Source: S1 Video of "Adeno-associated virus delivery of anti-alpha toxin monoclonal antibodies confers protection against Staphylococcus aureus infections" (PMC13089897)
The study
The authors give mice an adeno-associated virus (AAV) carrying the gene for MEDI4893, a human antibody against α-toxin, a pore-forming toxin secreted by S. aureus. They then test how treated and control mice respond to purified toxin and to lung and skin infection.

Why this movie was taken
It is the untreated control, to be compared with a matching movie of an AAV-MEDI4893-treated mouse. The liver of a living, anaesthetised C57Bl/6 mouse is filmed by spinning-disk intravital microscopy (10× objective). Red: platelets (anti-CD49b, AF647). White: Kupffer cells, the macrophages resident in the liver (anti-TIM-4, BV421). Dull green: hepatocytes (autofluorescence). Single panel. The file opens with a text title card, which is not image data. The recording covers about 20 min; 4 µg α-toxin was injected intravenously at 1 min. Frame interval and scale are not stated for the movie, and no clock or scale bar is visible in the frames checked.

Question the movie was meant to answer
Does the platelet signal in the liver vessels change after α-toxin injection in an untreated mouse, and if so when, where and how?

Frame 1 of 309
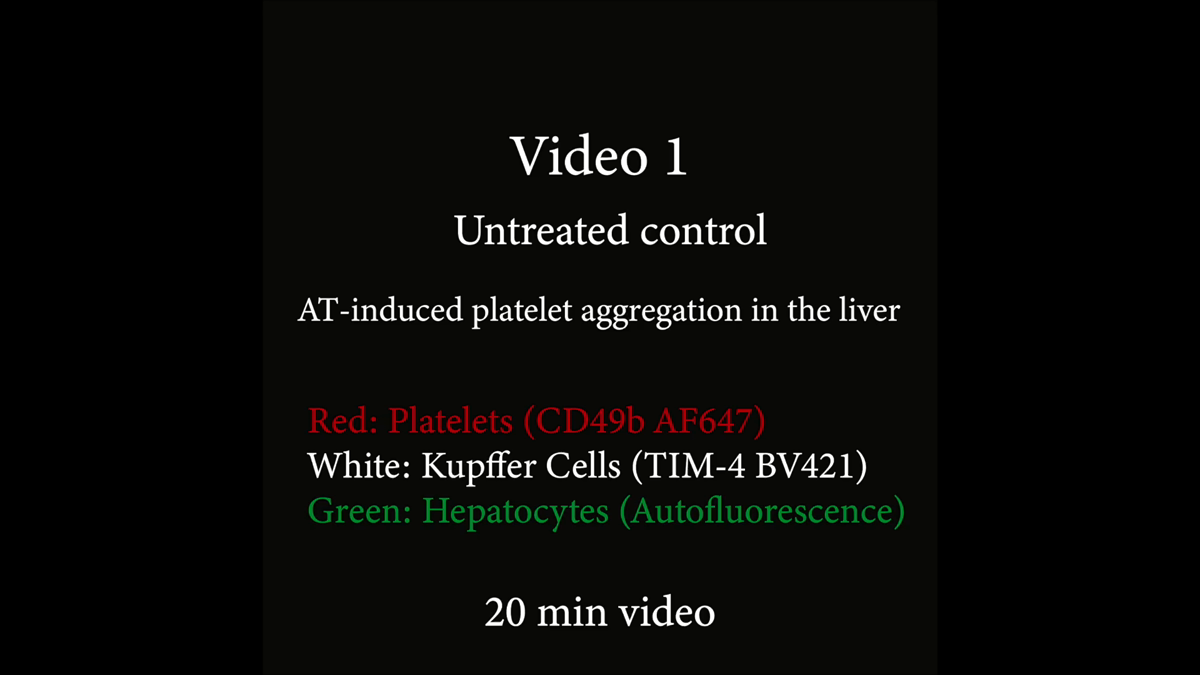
The system is the liver microcirculation of a living mouse, where portal and arterial blood percolates slowly through sinusoids, narrow channels running between plates of hepatocytes. Kupffer cells are anchored inside these channels and remove microbes and debris from the passing blood. Platelets normally travel through singly, and in other work they touch Kupffer cells only briefly. Anti-CD49b labels a platelet collagen-receptor subunit (integrin α2, also found on NK cells), so its signal should report where platelets slow, stick or pile up, but not by itself whether they are activated.

The experiment will challenge this flow with α-toxin. From other studies, the toxin binds ADAM10 and assembles into heptameric pores; the resulting calcium entry can activate platelets and make them bind one another through integrin αIIbβ3. Toxin damage to the endothelium could also promote adhesion. This mouse has no AAV-encoded MEDI4893, so that antibody is not there to block the toxin.

The liver's state cannot yet be read, because this frame is only a title card. Its phrase "AT-induced platelet aggregation" is the authors' conclusion, not evidence. The first tissue frames, if they precede injection at 1 min, must supply the baseline for platelets, Kupffer cells and hepatocytes.

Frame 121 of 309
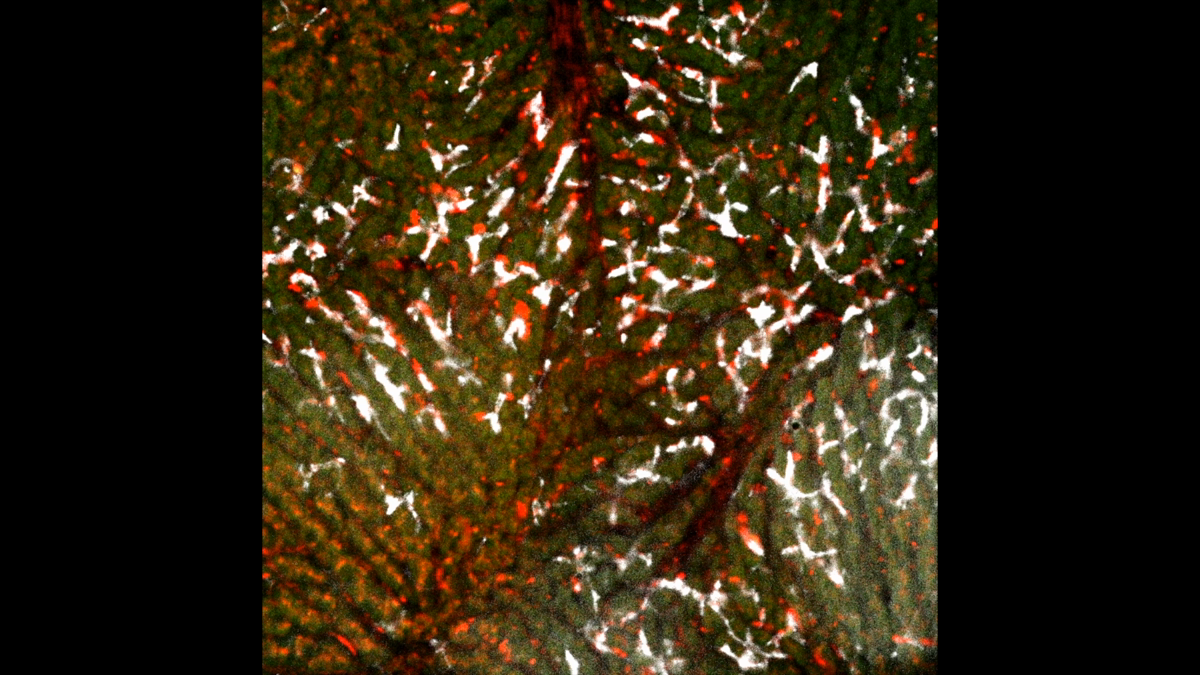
The liver is perfused, with its Kupffer cells spread through the sinusoids as a standing filter, and some CD49b-positive material is already held there. The TIM-4-positive cells are branched or stretched along the channels, as expected of macrophages anchored in flow. They are sparse where sinusoids converge radially on a dark vessel, probably a central vein, since in other work mouse Kupffer cells favour the periportal side.

CD49b signal forms discrete patches, many against Kupffer cells, while the larger vessels carry only dim streaks, probably platelets moving too fast to resolve. The patches could be brief platelet contacts, small clusters, NK cells or antibody taken up by Kupffer cells. The diffuse signal over Kupffer-poor hepatocytes may be partly autofluorescence.

This is the first tissue frame after the title card. If the 20 minutes are evenly sampled from here, about 6.4 seconds per frame, it precedes the toxin by about a minute and serves as the baseline, with CD49b patches covering about 1.4% of the field. Patches that persist, grow or multiply would indicate platelet accumulation.

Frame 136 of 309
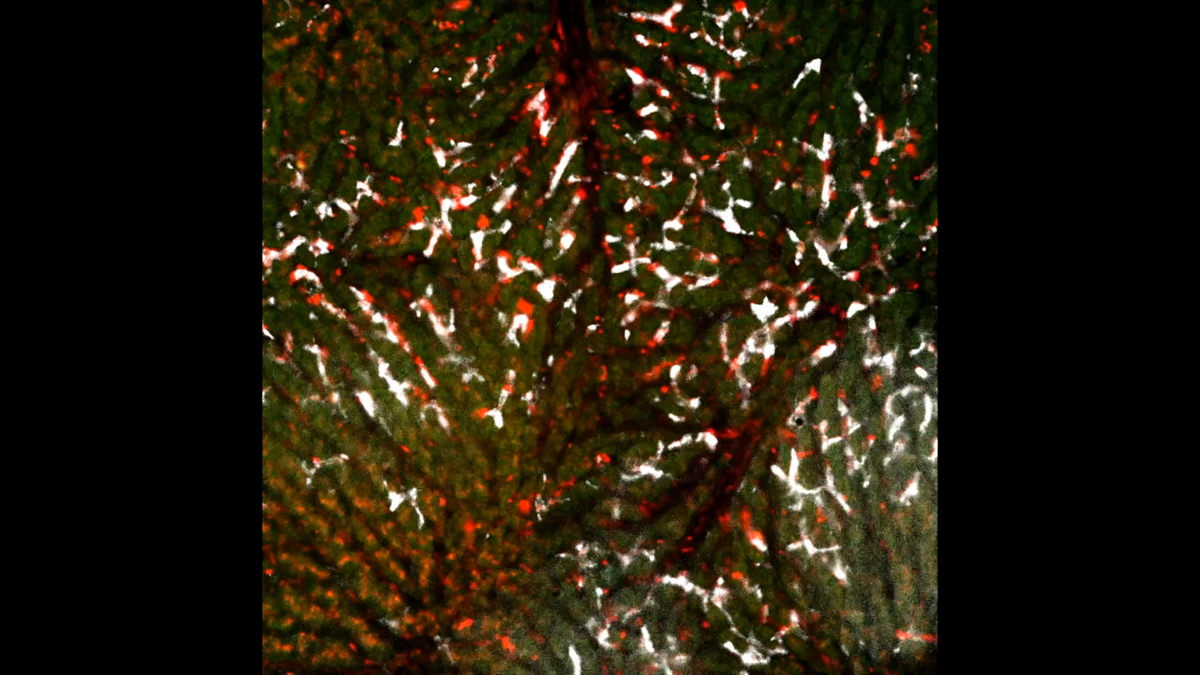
The liver is still perfused, and platelets show no build-up over this interval. CD49b streaks and dots in the larger vessels rearrange from one frame to the next, as expected of platelets passing in flow, and none of them grows into a lasting plug. Bright CD49b patches shrink from about 1.4% to 0.95% of the field. The antibody-treated mouse shows a similar early decline, so bleaching or free antibody leaving the blood explains it better than a response to toxin.

The larger patches beside Kupffer cells behave differently: the ones capping a forked macrophage and a horseshoe-shaped one stay in place at nearly the same size. This weakens the idea that they are brief platelet touches. They are more likely held platelet clusters, arrested NK cells or antibody bound or taken up by the macrophages. Kupffer cells keep their shapes and relative positions.

By even sampling, injection falls near frame 130, so toxin has probably been in the blood for about half a minute. The tissue shifts slightly in one step at frame 135, perhaps from handling or breathing, and no vessel changes with it. Any platelet response is not yet distinguishable from ordinary traffic.

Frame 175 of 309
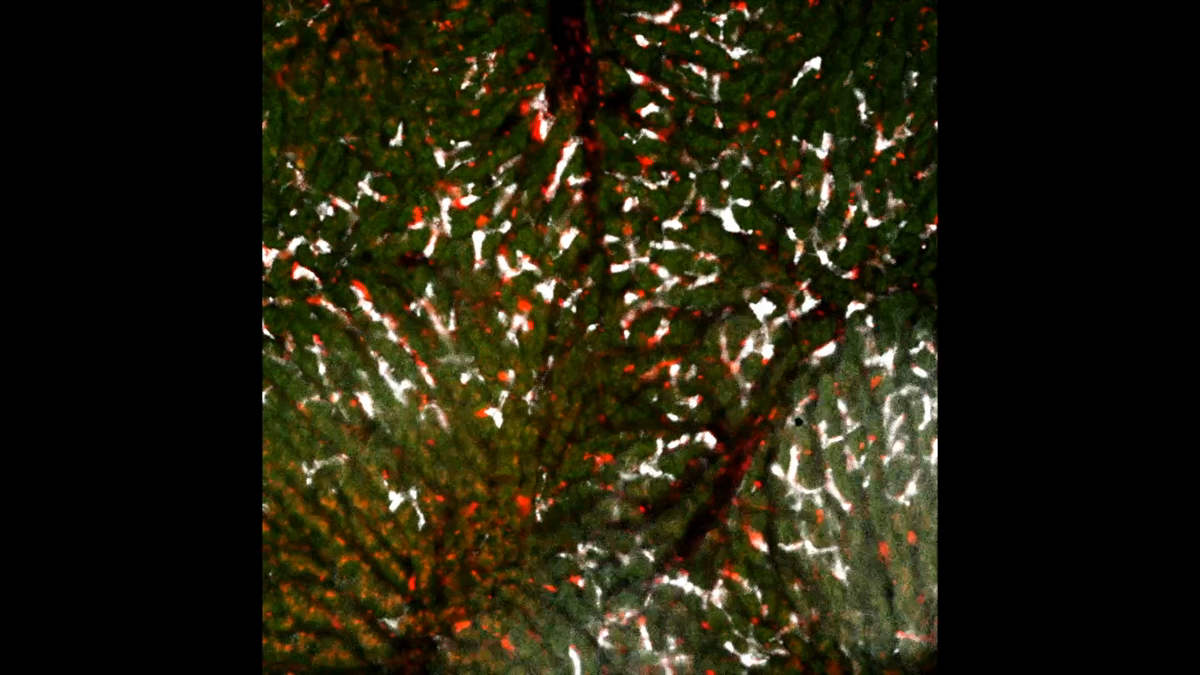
The liver still shows no sustained platelet aggregation, although by even sampling toxin has been circulating for nearly 5 minutes. CD49b-positive material keeps turning over at the Kupffer cells: a rod-shaped macrophage beside the dark vein gains signal along its flank, loses most of it, then regains a little. The patch capping the forked macrophage persists. Overall, losses outweigh gains: bright CD49b signal falls by almost half, to about 0.5% of the field, its lowest so far. The antibody-treated mouse declines in the same way over its first minutes, so bleaching or fading circulating antibody is likelier than toxin-driven platelet removal.

The large vessels remain open to flow, but their contents change in character. The smooth CD49b haze and streaks dim from about frame 160, and by frames 173–175 the lumen of the vein is dark with separate bright dots and short dashes. These could be slower platelets that the camera can now resolve, or the first small platelet clusters; neither can be told from CD49b alone.

Kupffer cells hold their position, and their gradual TIM-4 dimming is matched in the treated mouse. Any aggregation is therefore delayed, too small to resolve here, or occurring elsewhere, such as the lung.

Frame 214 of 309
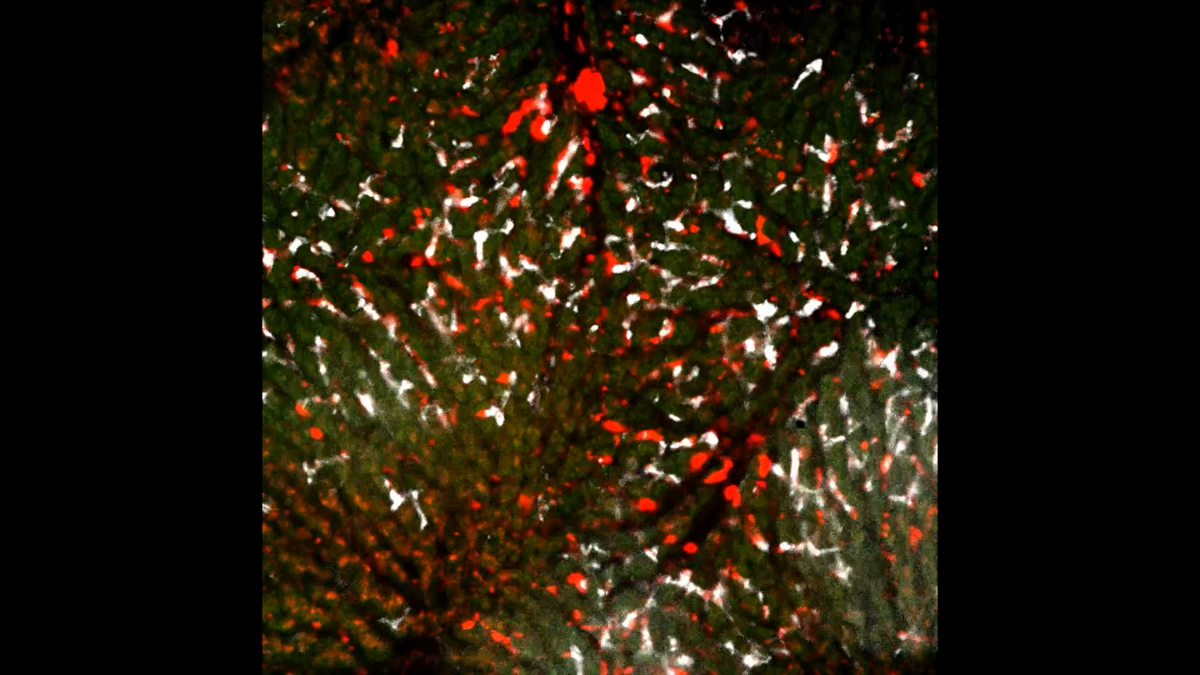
Platelets are now aggregating in the liver vessels. In the vein flanked by many Kupffer cells, a CD49b-positive clump appears around frame 186, stays in place and grows steadily, more than tenfold in area, into a mass filling much of the visible lumen by frame 214. A second vessel follows: small clumps come and go from about frame 200, and several large ones hold there by 214. CD49b deposits also lengthen along sinusoids beside Kupffer cells, while cover in the Kupffer-poor zone of converging sinusoids does not rise. Clumps may therefore be held mainly on the inflow side, if the affected vessels are portal.

With even sampling, the first lasting clump forms roughly 6 minutes after injection. Such a lag followed by growth would fit pore-driven calcium entry, then recruitment of further platelets through released ADP and αIIbβ3, though CD49b shows accumulation, not this mechanism. In other work, intravenous α-toxin drives microvascular platelet aggregation, and deleting platelet ADAM10 reduces aggregates in the infected liver [PMC10688991]. Whether clumps seed on damaged endothelium or lodge from upstream is unresolved.

The darker lumen and discrete dots noted at frame 175 may, in hindsight, have been early clumping. Kupffer cells stay put; their continued TIM-4 dimming is largely shared by the treated mouse.

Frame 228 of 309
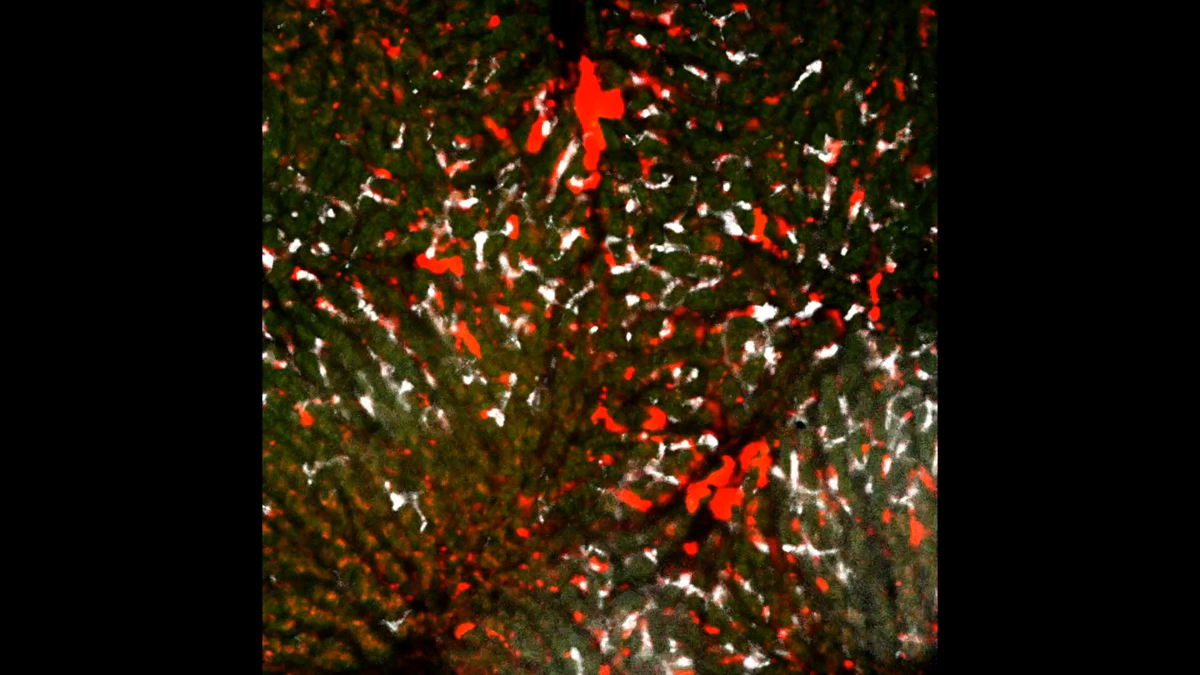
Platelet aggregation is becoming obstructive: separate clumps are joining into vessel-shaped masses, and CD49b cover nearly doubles, to about 3.5% of the field. In the first affected vein, the mass widens by frame 221 and bulges sideways, perhaps into a branch. By frames 226–228 it lengthens along the lumen as the beads of CD49b signal just beyond it thicken and merge with it. In the second vessel, separate clumps fuse into a lobed, branching mass. New clumps also reach smaller channels: one appears around frame 221 and lengthens, while a forked strand near it at about frame 218 has moved on by 224. The response is therefore spreading through the liver rather than feeding a single plug.

Fusion and elongation suggest that captured platelets or small aggregates are bridging to one another, probably through αIIbβ3. The lumen just above the first mass carries few CD49b dots at frame 228, but it was equally sparse before the mass formed, so this does not by itself show blocked flow. The Kupffer-poor zone gains no net CD49b cover, and Kupffer cells stay anchored, although their TIM-4 signal keeps fading.

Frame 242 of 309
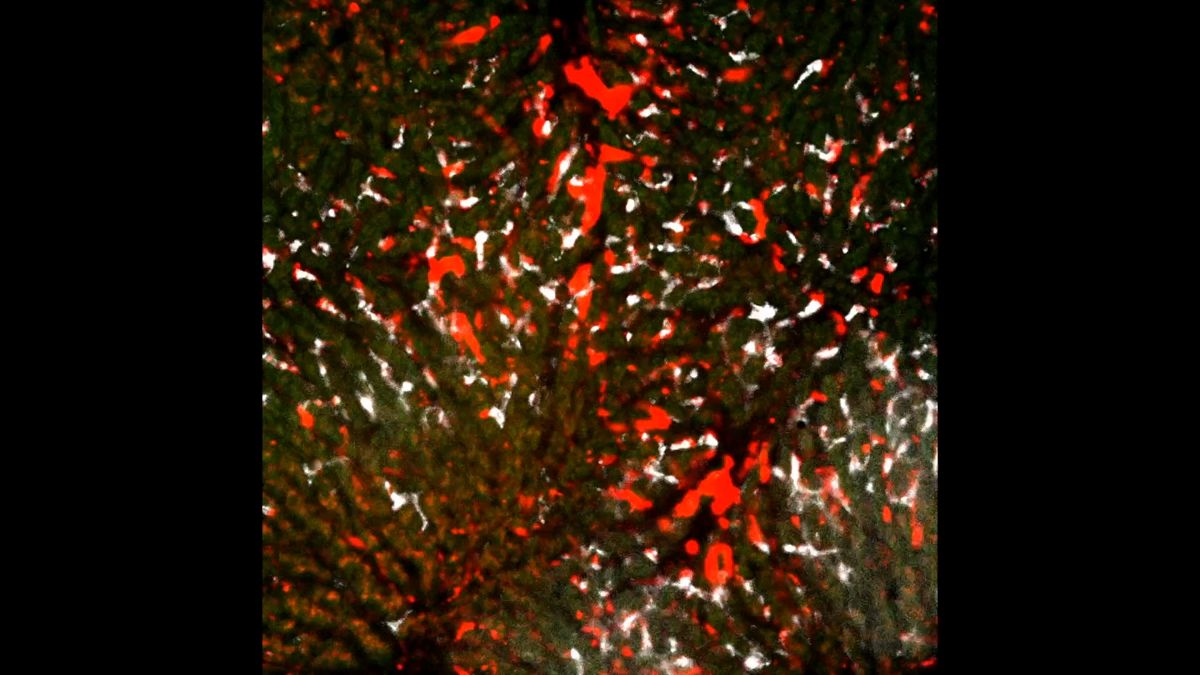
The platelet aggregates are now breaking up and travelling, so they act less like fixed plugs than like deformable emboli. In the first vein, the mass stretches along the lumen until frame 232 and separates at 233. The upper part stays at the sideways bulge. By frame 237 the lower part has become a middle piece reaching into a side channel and another piece farther along the vessel, which advances and lengthens by 242. This suggests that blood pressure is pulling apart and pushing weakly bonded platelets, so some flow persists past the masses.

The spread from a wide trunk into narrower branches supports a portal vessel. In the second vessel, a lobe separates at frame 234, moves along its channel and opens into a ring by about frame 242, perhaps platelets lining a channel that is still open. Smaller clumps beside Kupffer cells also shrink or disappear and are replaced, while the macrophages stay anchored. Break-up is not clearance: CD49b cover still rises, from about 3.5% to 4.2% of the field. The Kupffer-poor zone still holds few large clumps, perhaps because most lodge upstream of it.

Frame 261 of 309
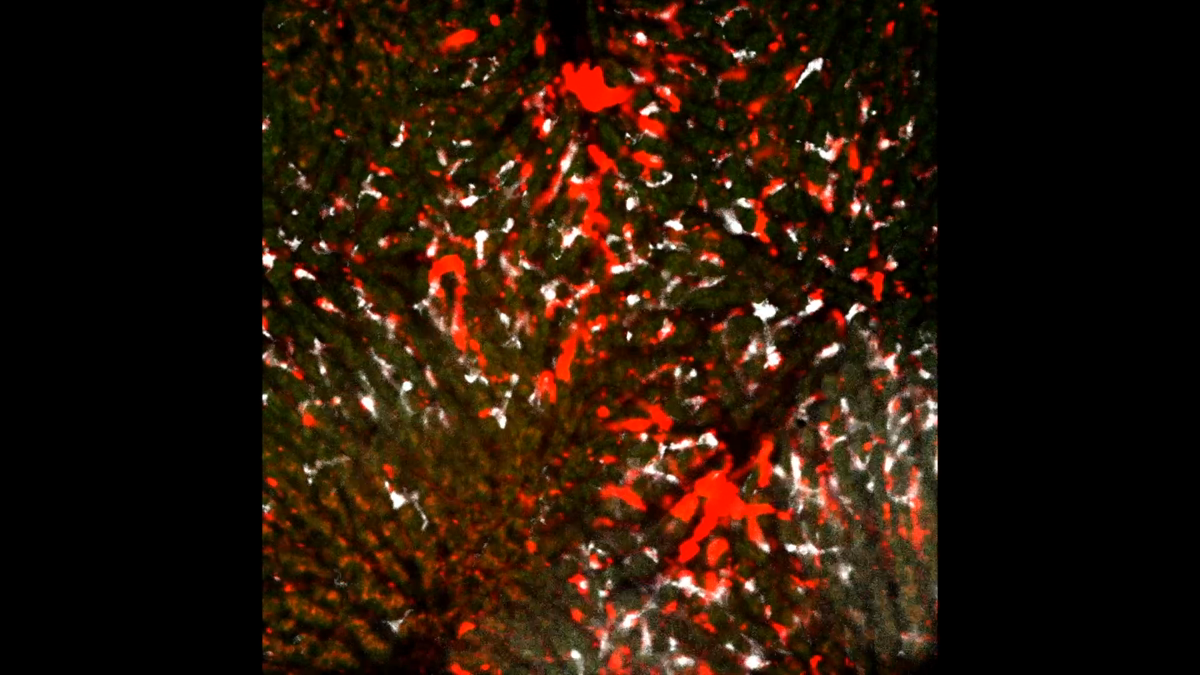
The aggregates are being pushed out of the wider vessels and are lodging in the finer channels they feed, so obstruction is moving toward the sinusoids. In the first vein, the farther piece advances until about frame 245 and then barely moves, while the middle piece thins into a beaded strand whose tail wedges beside a Kupffer cell by about frame 251. The upper mass sends a tongue into a side channel at frame 258, and a piece lies apart there by frame 261, yet the mass grows by about a fifth, probably because arriving platelets more than replace what is lost.

In the second vessel, neighbouring lobes join the mass, which roughly doubles and becomes star-shaped, its arms reaching into several branches. This divergence strengthens the portal reading. The ring stretches and breaks into pieces by frame 251, so it was more likely a looped aggregate than platelets lining an open channel.

Some flow persists: small clumps near the horseshoe-shaped Kupffer cell come and go within a few frames, while a thin strand along that cell stays about the same length. Total CD49b cover climbs more slowly, to about 5.3% of the field. Kupffer cells stay anchored, and the Kupffer-poor zone remains largely spared of big clumps.

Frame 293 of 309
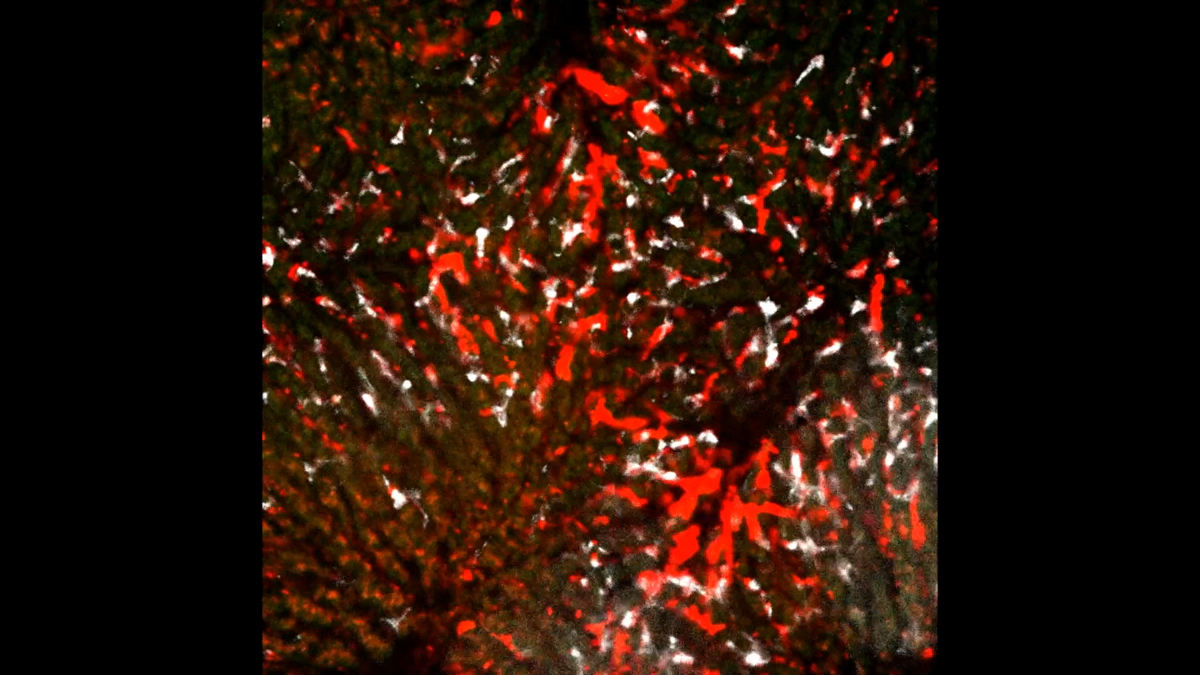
Platelet accumulation has reached a plateau: aggregates shift between vessels and branches, but total CD49b cover stays near 5.5% of the field, so the liver is redistributing them rather than clearing them. In the first vein, the upper mass flattens into the side channel by frame 277. Around frame 283 it parts, leaving about half its former area in the vein and a separate piece beside a Kupffer cell. Loss now exceeds arrival at this site, perhaps because circulating platelets are depleted or blood is diverted to other vessels.

The second vessel goes the other way at first. Its star-shaped mass goes on enlarging, to its greatest extent around frames 282–289, as nearby lobes join and its arms lengthen. Between frames 292 and 293, about 6 seconds, it splits: a dark gap opens through the core and leaves pieces in several branches. Slow growth followed by sudden splitting suggests flow finally broke weak platelet bonds, reopening part of the lumen.

Elsewhere, a clump in a narrow channel near Kupffer cells stretches into a rod by about frame 281, as if moulded by the channel, then stays. Many deposits barely move, so obstruction downstream persists. Kupffer cells remain anchored, and the Kupffer-poor zone still lacks large clumps.

